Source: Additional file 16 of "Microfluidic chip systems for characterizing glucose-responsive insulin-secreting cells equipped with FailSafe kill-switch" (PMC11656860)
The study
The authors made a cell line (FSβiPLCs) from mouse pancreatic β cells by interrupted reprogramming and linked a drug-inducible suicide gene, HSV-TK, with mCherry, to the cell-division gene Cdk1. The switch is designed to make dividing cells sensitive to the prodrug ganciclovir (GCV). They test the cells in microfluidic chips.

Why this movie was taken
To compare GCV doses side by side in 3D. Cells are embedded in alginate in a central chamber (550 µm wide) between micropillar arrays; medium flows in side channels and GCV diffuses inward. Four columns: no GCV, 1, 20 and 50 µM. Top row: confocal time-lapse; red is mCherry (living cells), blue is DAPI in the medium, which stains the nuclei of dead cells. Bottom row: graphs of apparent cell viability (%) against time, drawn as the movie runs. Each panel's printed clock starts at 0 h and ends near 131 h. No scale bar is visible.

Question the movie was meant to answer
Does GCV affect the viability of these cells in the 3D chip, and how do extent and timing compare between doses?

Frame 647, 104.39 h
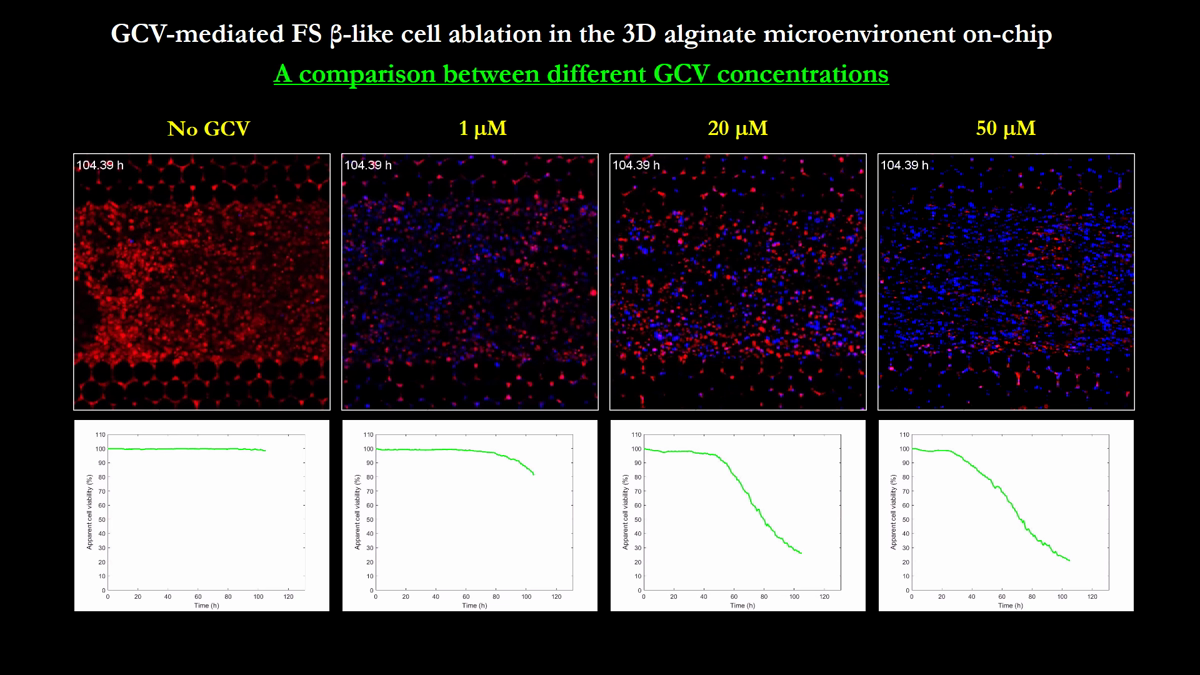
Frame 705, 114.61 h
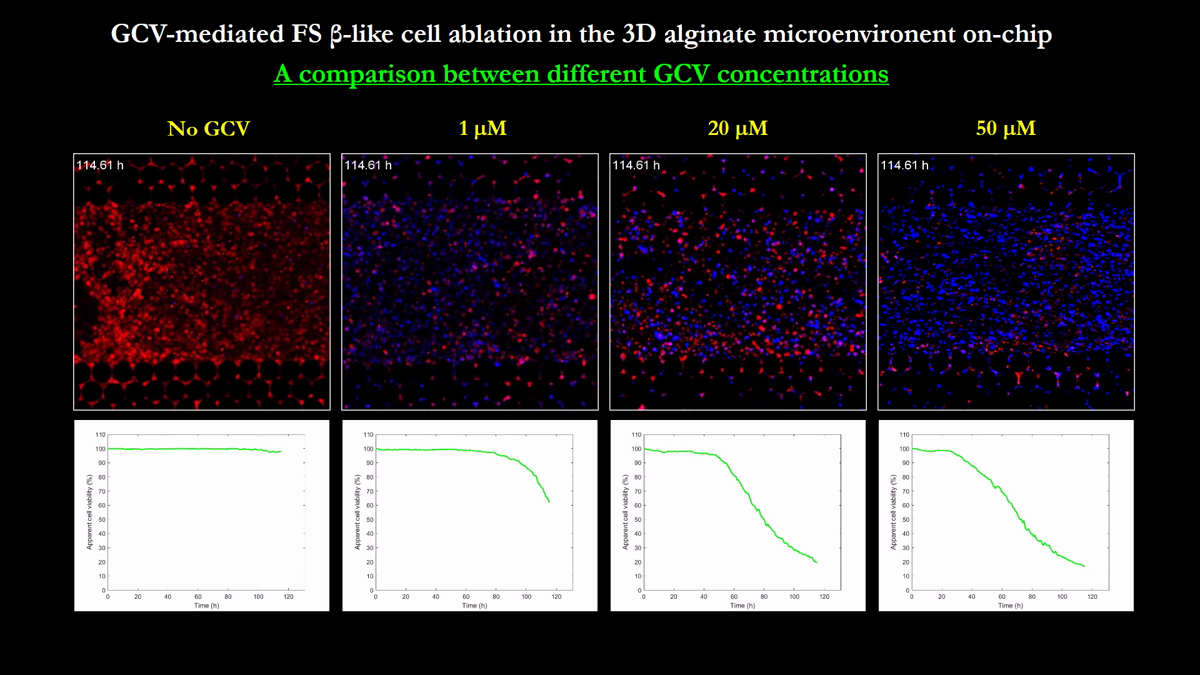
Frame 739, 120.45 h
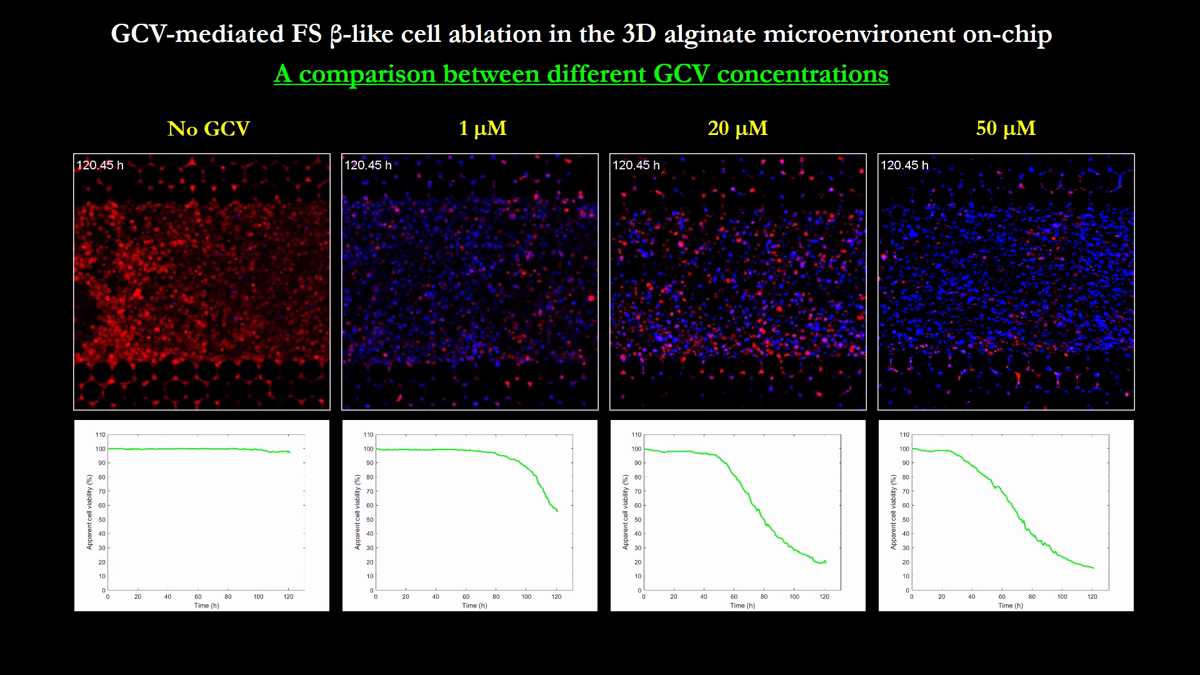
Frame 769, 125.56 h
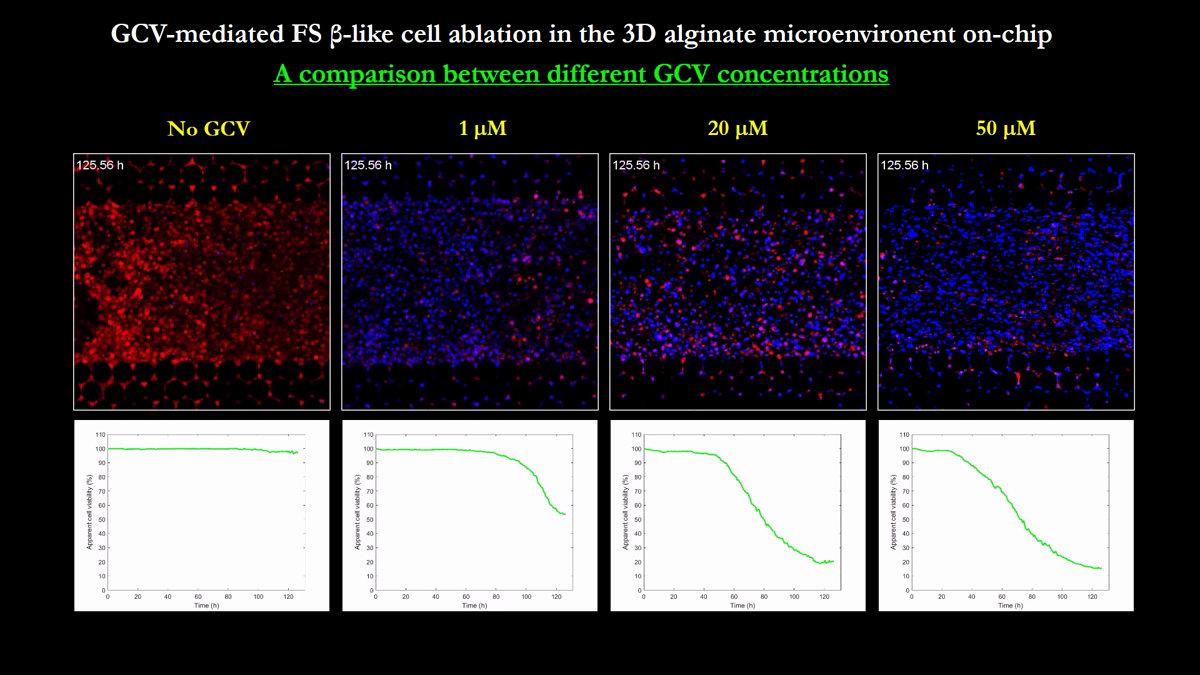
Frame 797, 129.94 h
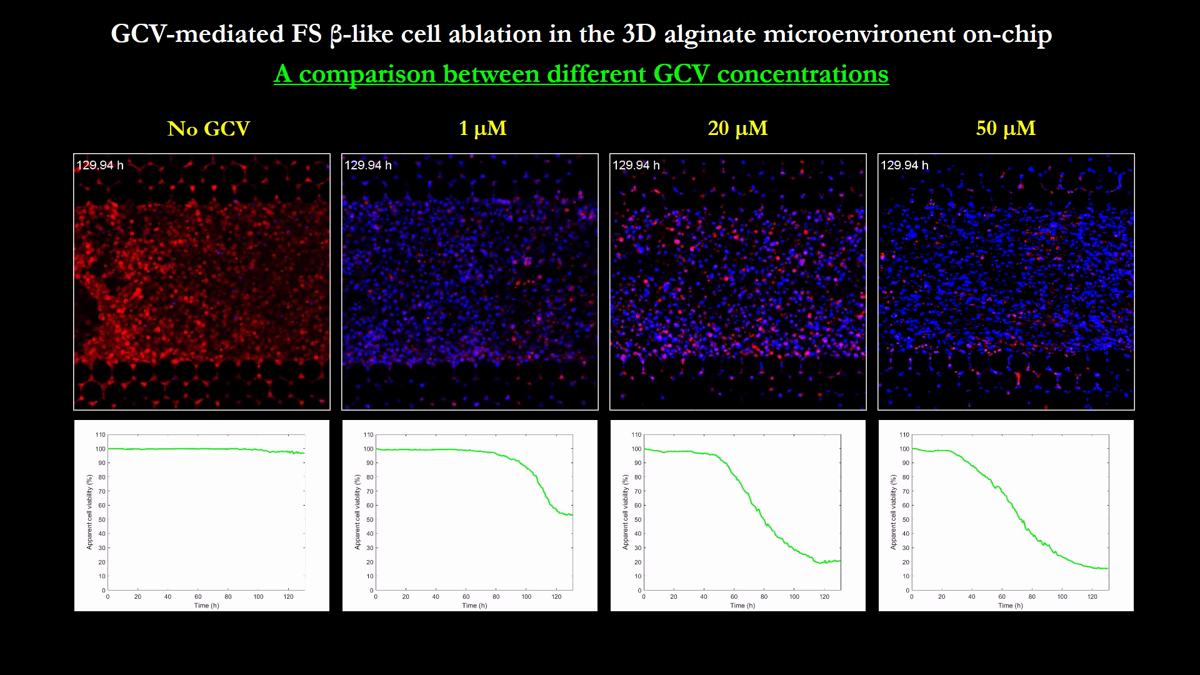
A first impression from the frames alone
Late membrane failure at 1 µM may spread along the chamber rather than inward from the channels. Seen: from about 95–105 h DAPI-positive nuclei are densest over one part of the 1 µM gel. By about 116–124 h they fill roughly the first two-thirds of its length, while mCherry-bright, DAPI-poor cells hold the far end. By about 130 h DAPI has spread over most of that end too. The earlier notes recorded the end-to-end difference but did not treat it as movement. GCV and DAPI enter from the side channels, so a supply front should run across the width, not along the length. Inference: failure could pass between neighbours, through gap-junction transfer of phosphorylated GCV or toxic products of dying cells. A gradient along the flow direction, a gradient in cell density or cycling, or uneven DAPI and illumination could look the same. Low dose is where a slow neighbour effect would be easiest to see, because few cells die on their own before it.

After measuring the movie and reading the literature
Dead-cell pattern at low dose stays in place
In the one low-dose chip filmed, one end of the gel carries about twice as much dead-cell stain as the other, but that ratio is already there by 70 hours and stays about the same to the end, so the late spread along the chamber that the eye sees was not found in the measurements.

First, what could not be tested: there is one 1 µM chip, no raw stacks, no reversed flow and no gap-junction blocker, and a delay fit for slow order before about 95 h was uninformative.

The first reader saw dead-cell stain fill the 1 µM gel from one end towards the other, at about 95-130 h, and asked whether death passes between neighbours. The contrast between ends is real; travel in that window was not found.

Additional file 13 shows the same chip with DAPI in its own panel. At 130 h there are 351 DAPI objects left and 139 right of a line at 0.62 of the length, a density ratio of 1.5; at 95 h the ratio was 1.6 (115 and 43). Total DAPI signal is 2.0 to 2.3 times higher on the left from 70 to 130 h, and the step between the halves does not advance. Of 335 nuclei, 236 left and 99 right reach half their final brightness at the same median, 125.6 h; the slope is -1.9 h per panel (95% CI -5.3 to 0.7). Artificial fronts crossing in 10 or 20 h were recovered by this test; 5 h was marginal.

Some measurements point the other way. The ratio climbed from 1.1 at 40 h to 2.0 at 70 h, so the difference develops. The area of bright pixels was 2.9 times larger on the left at 95 h but 2.0 times at 116 h: the right end does gain bright nuclei. Mean signal on the right crosses a fixed level several hours later. Together brightening at both ends with unequal amplitude explains what the eye saw, but a modest late catch-up is not excluded.

The cause of the difference is untested. Starting mCherry counts are even, and stain between the pillars is not left-biased. mCherry falls earlier on the left, which suggests, without proving, more drug-sensitive cells or a depth difference there. Flow runs along the chamber, so a supply gradient is possible; the 20 and 50 µM chips begin with the right end ahead and the left catches up, so axial differences are not confined to low dose or to one direction.

The image keeps filling after 120 h while the authors' DAPI graph flattens, so late brightening may not all be new death.

The paper pools five positions and says nothing about where cells die; Fig. 3d shows a redder end without comment. TK/GCV bystander killing is established and is not demonstrated here.

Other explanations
1. Neighbour-to-neighbour wave along the chamber, 95-130 h: about 4%. Needs a moving boundary and axial onset order; neither seen. Falling bright-area ratio is its only support. Crossing in about 5 h or less is not well excluded. Slow spread before 95 h is untested.
2. Flow-linked supply gradient causing the static difference: about 12%. Flow is parallel to the long axis, so the first reader's width-only premise is incomplete. Against: 20 and 50 µM start with the opposite sign, if panels share an orientation, which is not stated; fluorescein fills the chamber within minutes.
3. Uneven illumination or DAPI supply: about 15%. Pillar-gap DAPI at 130 h is not left-biased (top 11.1,5.6,12.7,11.2,9.7,9.5; bottom 5.9,6.6,5.2,6.1,3.8,8.5), against it.
4. Uniform display gain: bottom pillar rows stay at about 10 while the gel doubles, against a uniform gain; top pillar rows rise from 12.2 to 16.5, so a local or depth change stays possible.
5. Order across the width: edges earlier at 1 µM (edge-distance rho 0.45-0.54; 0.23-0.31 in the interior). A bright strip on the bottom pillar edge contributes, so this is not claimed as a supply front.

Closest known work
Nearest opened: PMC5142513, tunnelling nanotubes as a long-range route for viral-TK-activated GCV, also reviewing gap-junction bystander killing. Same prodrug and cell-to-cell idea; differs in using virus-infected co-cultures, with no tissue-scale front in the passages read. PMC3701623 (opened): gap-junction coupling increases HSV-TK/GCV bystander killing in B16 cells; no spatial timing in the passages read. PMC11656860 (opened): the source. PMC8834506, PMC6986055: listings only. Left as new: nothing established; only an untested short-range likeness of onset times in one chip.

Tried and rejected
Fixed-level column crossing as evidence of spread: rejected, since per-nucleus onset shows no axial order. Column delay fit: uninformative, not used for the conclusion. Earlier claim that the other doses show no axial order: withdrawn, they show weak or catch-up order. Earlier claim that the pattern is fixed from the start: narrowed to 70 h onward. Uniform gain as whole cause: bottom pillar rows steady. Drift: under 0.5 px. Starting mCherry object density: even. Overlay colour bleed: avoided with the separate DAPI panel. One script failed; one printout was cut off, its 50 µM late values were recomputed.

